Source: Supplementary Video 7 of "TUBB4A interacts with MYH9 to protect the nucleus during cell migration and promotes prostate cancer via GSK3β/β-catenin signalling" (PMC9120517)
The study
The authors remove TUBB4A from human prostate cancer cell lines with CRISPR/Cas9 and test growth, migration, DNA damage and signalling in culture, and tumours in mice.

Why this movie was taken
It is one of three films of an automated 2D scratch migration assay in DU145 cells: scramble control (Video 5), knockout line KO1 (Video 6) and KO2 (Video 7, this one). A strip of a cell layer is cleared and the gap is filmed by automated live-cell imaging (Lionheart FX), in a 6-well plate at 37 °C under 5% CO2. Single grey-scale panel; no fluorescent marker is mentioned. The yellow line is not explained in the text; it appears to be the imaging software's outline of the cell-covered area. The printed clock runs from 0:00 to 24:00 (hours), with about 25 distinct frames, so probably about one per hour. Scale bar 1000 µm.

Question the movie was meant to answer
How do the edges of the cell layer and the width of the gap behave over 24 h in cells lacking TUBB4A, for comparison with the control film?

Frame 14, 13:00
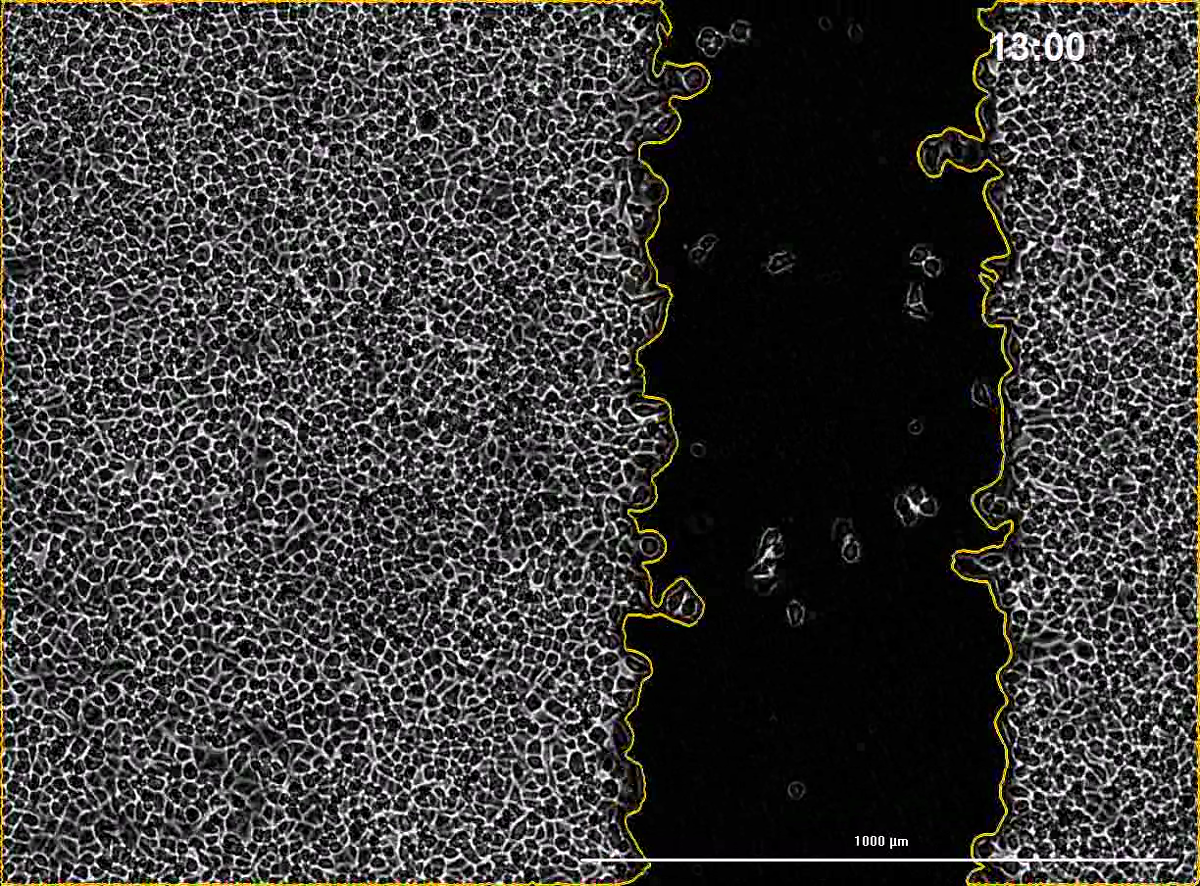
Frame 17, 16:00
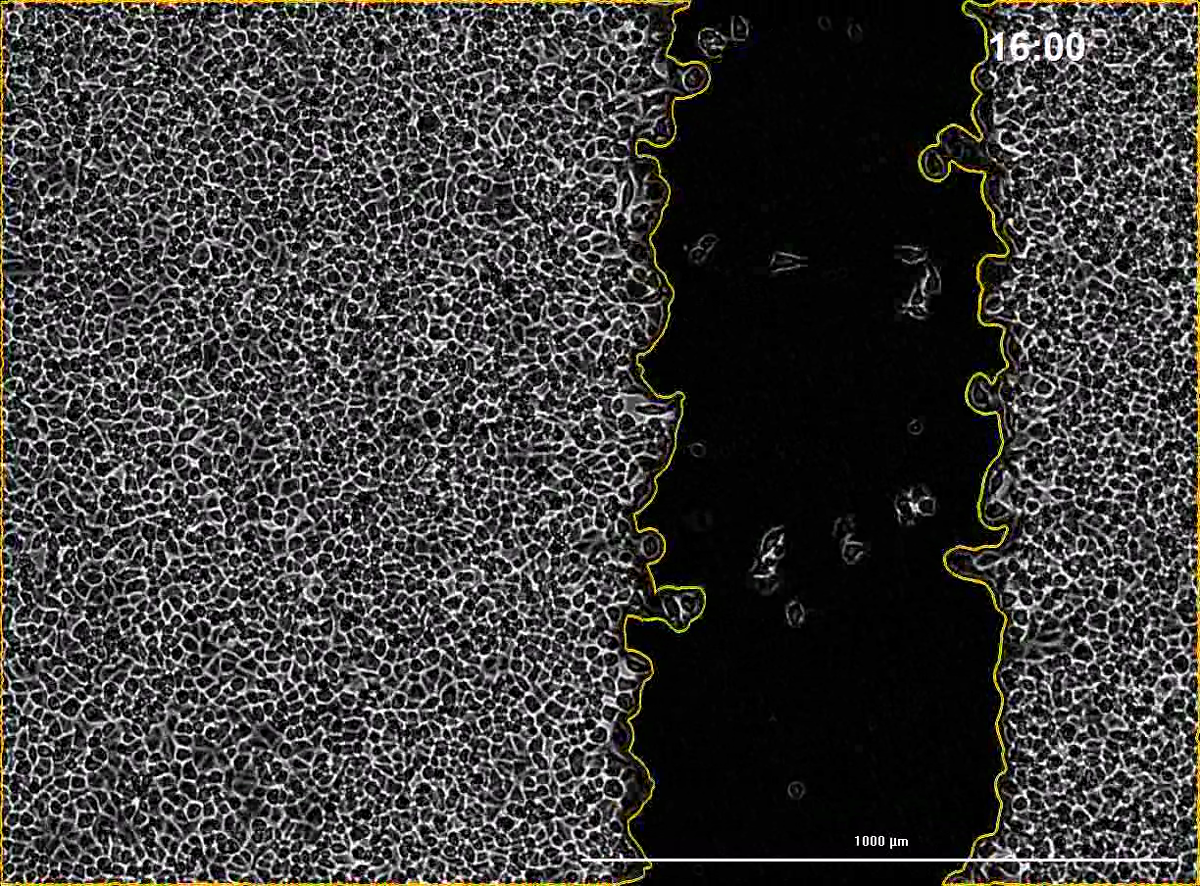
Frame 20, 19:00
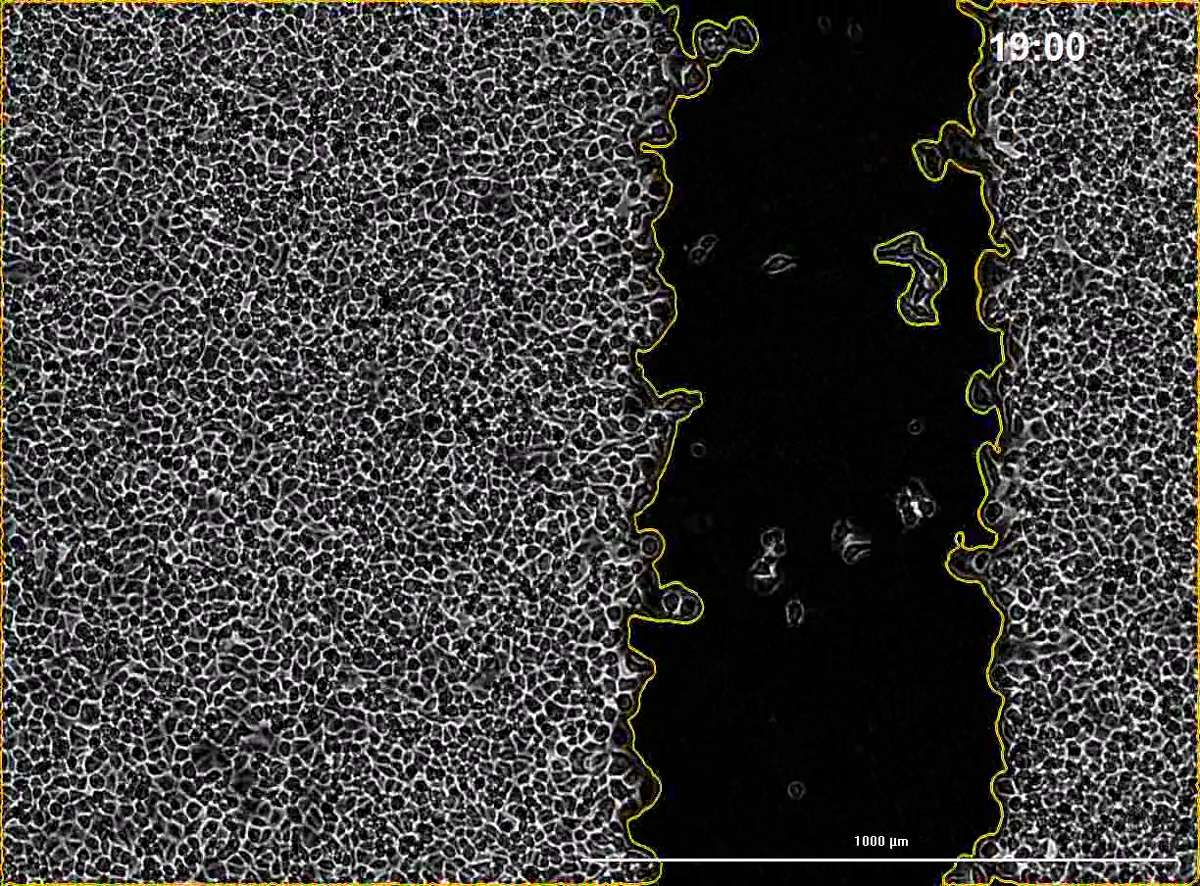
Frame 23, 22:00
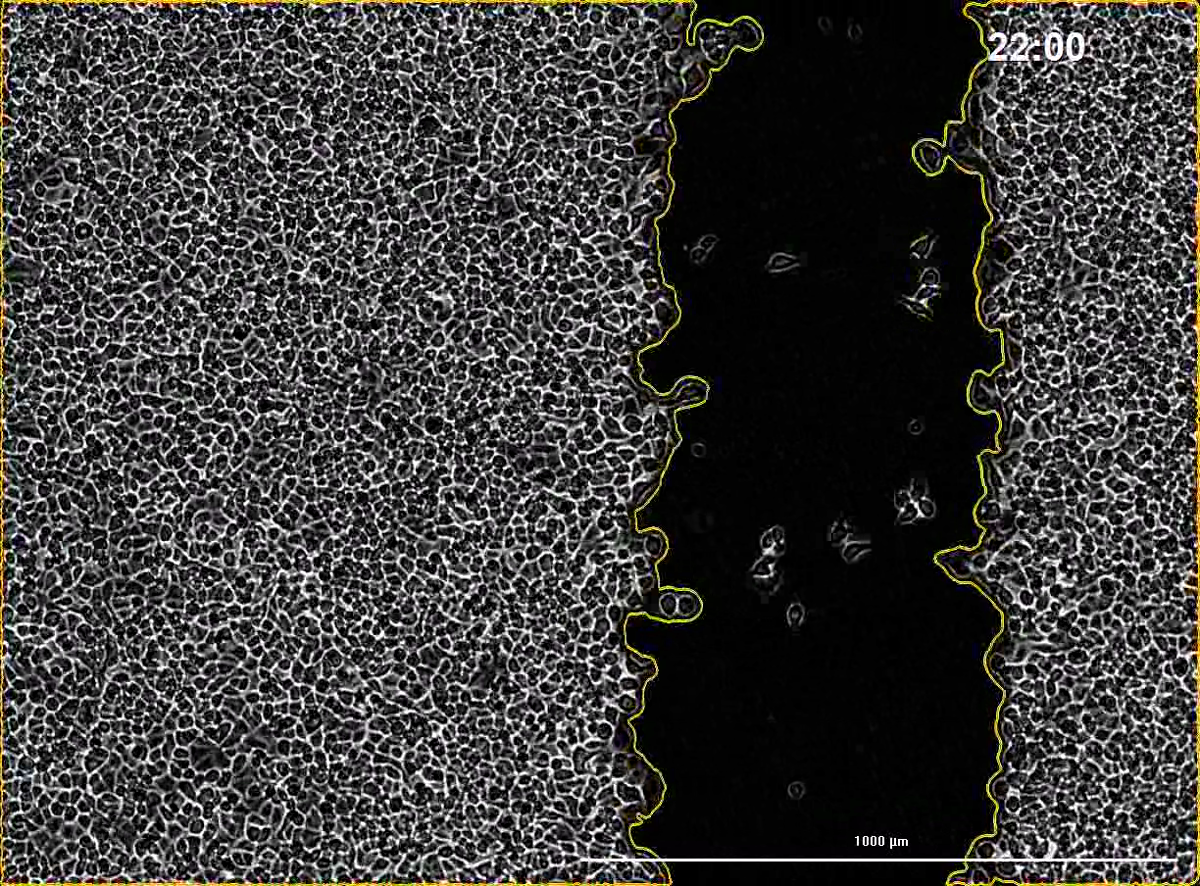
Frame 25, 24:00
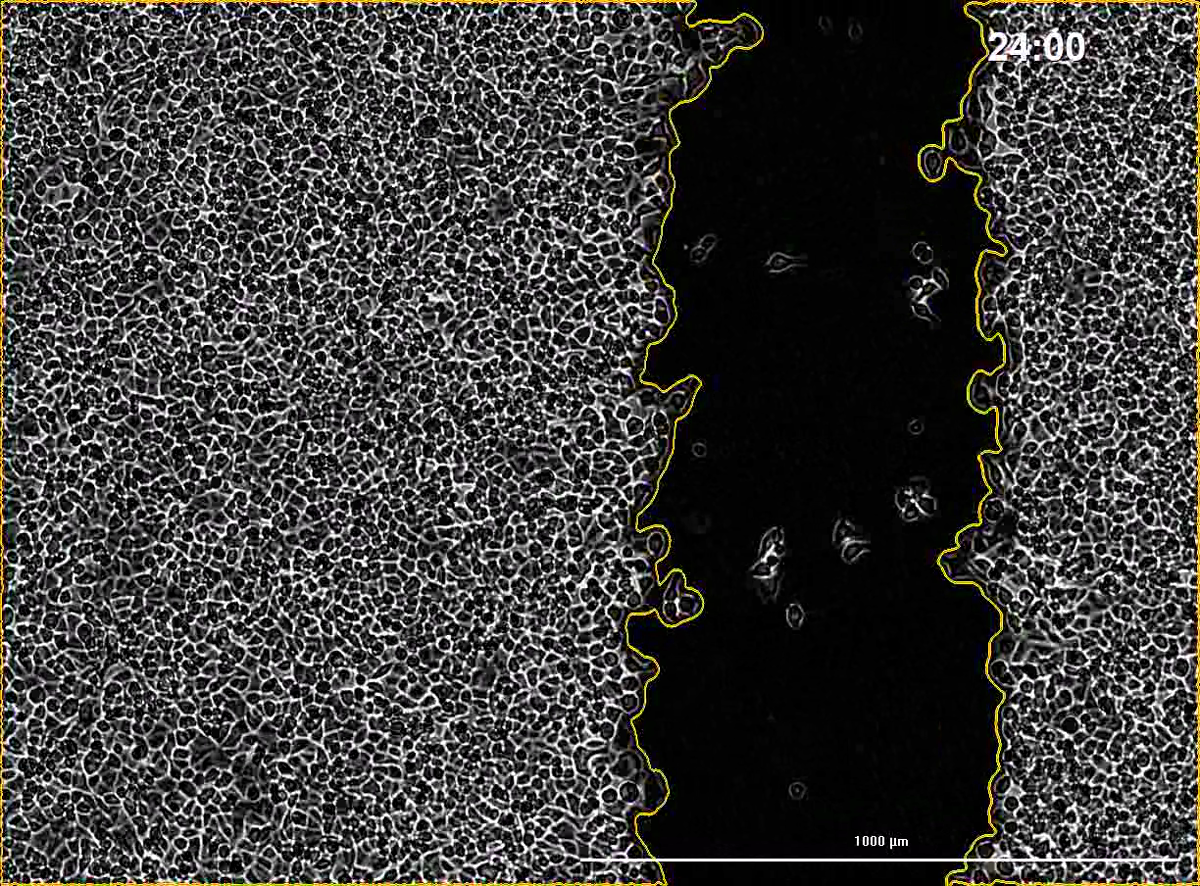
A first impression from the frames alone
A lone knockout cell stays elongated for many hours but barely travels. Seen in frames: this cell is polygonal early on. It becomes spindle- or teardrop-shaped by about 12:00 and keeps roughly one axis, across the gap, from 16:00 to 24:00, with a tapered end on its right from about 20:00. Relative to the neighbouring pair its net shift over the whole movie is only about a cell diameter. It touches no other cell. Inference: it keeps an elongated shape without sheet restraint or crowding, so neither short-lived polarity nor neighbour restraint, the explanations offered in the notes, accounts for its lack of travel. Coupling from shape to translocation may fail instead, for example through poor rear release, weak traction or two opposed ends. The stray could also be scrape-damaged.

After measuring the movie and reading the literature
Lone knockout cell holds spindle shape, stays put
One isolated prostate cancer cell lacking TUBB4A held a spindle shape for about eight hours while barely moving, as did one stray cell in the second knockout line, but most cells with or without the gene also moved little, so this cannot be put down to the knockout.

The test that matters most, comparison with control, does not support a knockout-specific effect. In the sparse films, 11 of 11 elongated KO tracks and 17 of 21 elongated control tracks moved less than half a cell length over nine frames; net shifts did not differ (p=0.45), and round cells of both genotypes were as static. Contaminating pairs and debris make this a weak test, but it is the only one available. Viability, adhesion, traction, rescue and finer time sampling could not be tested.

What is seen is one cell. It lands round, spreads, and touches no neighbour. For the first half-day it is a changing polygon. At 12:00 it is a spindle pointing left, at 15:00 a triangle, and from 16:00 a spindle tapering right. It then holds an almost horizontal axis to 24:00, with aspect ratio 1.46-1.95. Its net shift is 8.8 px, about 15 um, from 1:00 to 24:00 and 2.3 px over the last eight hours, with debris drift of about 2 px or less. Compression truncates the right tip, but the body is resolved.

The first reader's account needs narrowing. Elongation was not continuous from 12:00. Reversible polarity does apply before 16:00, and a path of 87 px against a net 8.8 px fits shuttling, although segmentation noise contributes. Neighbour restraint is excluded for this cell; for the last eight hours, so is loss of the axis at hourly resolution.

The closest repeat is one stray in the KO1 scratch film: it lengthens at both ends to an aspect ratio of 2.5-3.5 from 15:00 to 24:00 while its centre stays within about 5 px. The scramble scratch film offers no comparable cell. Some isolated sparse KO1 cells look similar, but single static angular control cells also exist and both sparse films slow after frame 32. In favour of a difference, the farthest-moving elongated cells were control (92, 41, 32 px versus a KO maximum of 28), and no clean control was found static and elongated for eight hours; both points are post hoc.

The source paper reports slower movement and plots wound confluence, without single-cell shape or tracks in what I read. TUBB4A knockdown also slows melanoma migration. What remains new is a two-cell description. I read it as ordinary slow-stray behaviour, with two opposed anchored ends as an inference and a TUBB4A-specific cause unproven.

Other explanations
(1) TUBB4A-dependent failure to turn shape into travel: ~12%. For: 1 KO2 cell, 1 KO1 stray; by eye, after the fact, about five isolated elongated sparse KO1 cells with 1-11 px net shift; the largest shifts among elongated tracks are control (92, 41, 32 px; KO maximum 28). Against: no significant difference; single static angular control cells, e.g. (833,193) 1 px and (1016,680) 7 px; all sparse KO cells are one film of one line.
(2) Scrape-damaged or dying cell: ~13%. For: scrape stray; path only 2.9 px over the last four hours. Against: it attached, spread and reshaped repeatedly, with no rounding or blebbing seen; KO1 stray still lengthens to 24:00. Untested without viability dye.
(3) Reversible polarity or shuttling: ~10% as the main cause. For: left-to-right reversal with a triangular stage, path 87 px versus net 8.8 px. Against as full account: axis steady 16:00-24:00. Hourly sampling cannot see faster shuttling.
(4) General slowing of the culture late in the film: ~3%. Sheet correlation rises and both sparse films slow strongly after frame ~32, but the scratch sheet does not stop.
(5) Compression or display artefact: ~2%. It affects tips, not the body.
Neighbour restraint is excluded for this cell: it touches none.

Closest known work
Nearest opened: PMC9120517, the source: same cells and films, KO slows 2D movement and wound closure. Left as new: only the description of one KO2 stray and one KO1 stray that hold a spindle shape without travelling. PMC10345940 (opened at passages): TUBB4A knockdown slows wound and Transwell migration in melanoma cells; no single-cell shape result in those passages. Not opened, abstract openings only: PMC7265309 (microtubules promote protrusion retraction in dendritic cells), PMC7463699 (FAK in stabilising the cell rear in spreading fibroblasts), PMC4749554 (continuous and discontinuous mesenchymal migration).

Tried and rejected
All-frame sparse tracks: rejected because both films slow after frame ~32; the striking late static control spindles are confounded by that. 8 h windows limited to frames 1-30: elongated in 4 of 34 control and 7 of 30 KO tracks; 3 of 4 and 7 of 7 moved under half a length. On inspection control hits are debris or touching/clustered cells, and some KO hits are not clean, so the 4 versus 7 difference is not used. 9-frame windows (about 4 h if 49 frames span 24 h): no difference; several hits in both films are touching or dividing pairs or debris, and some control hits look round. Visual cleaning would favour a difference but is post hoc and unblinded. Overall 8 h net shift was lower in KO (median 7.9 versus 14.9 px), matching the paper, not specific to elongated cells. Scramble scratch strays: a touching pair and a faint flat cell, later hidden by compression. Checks failed on a missing module.

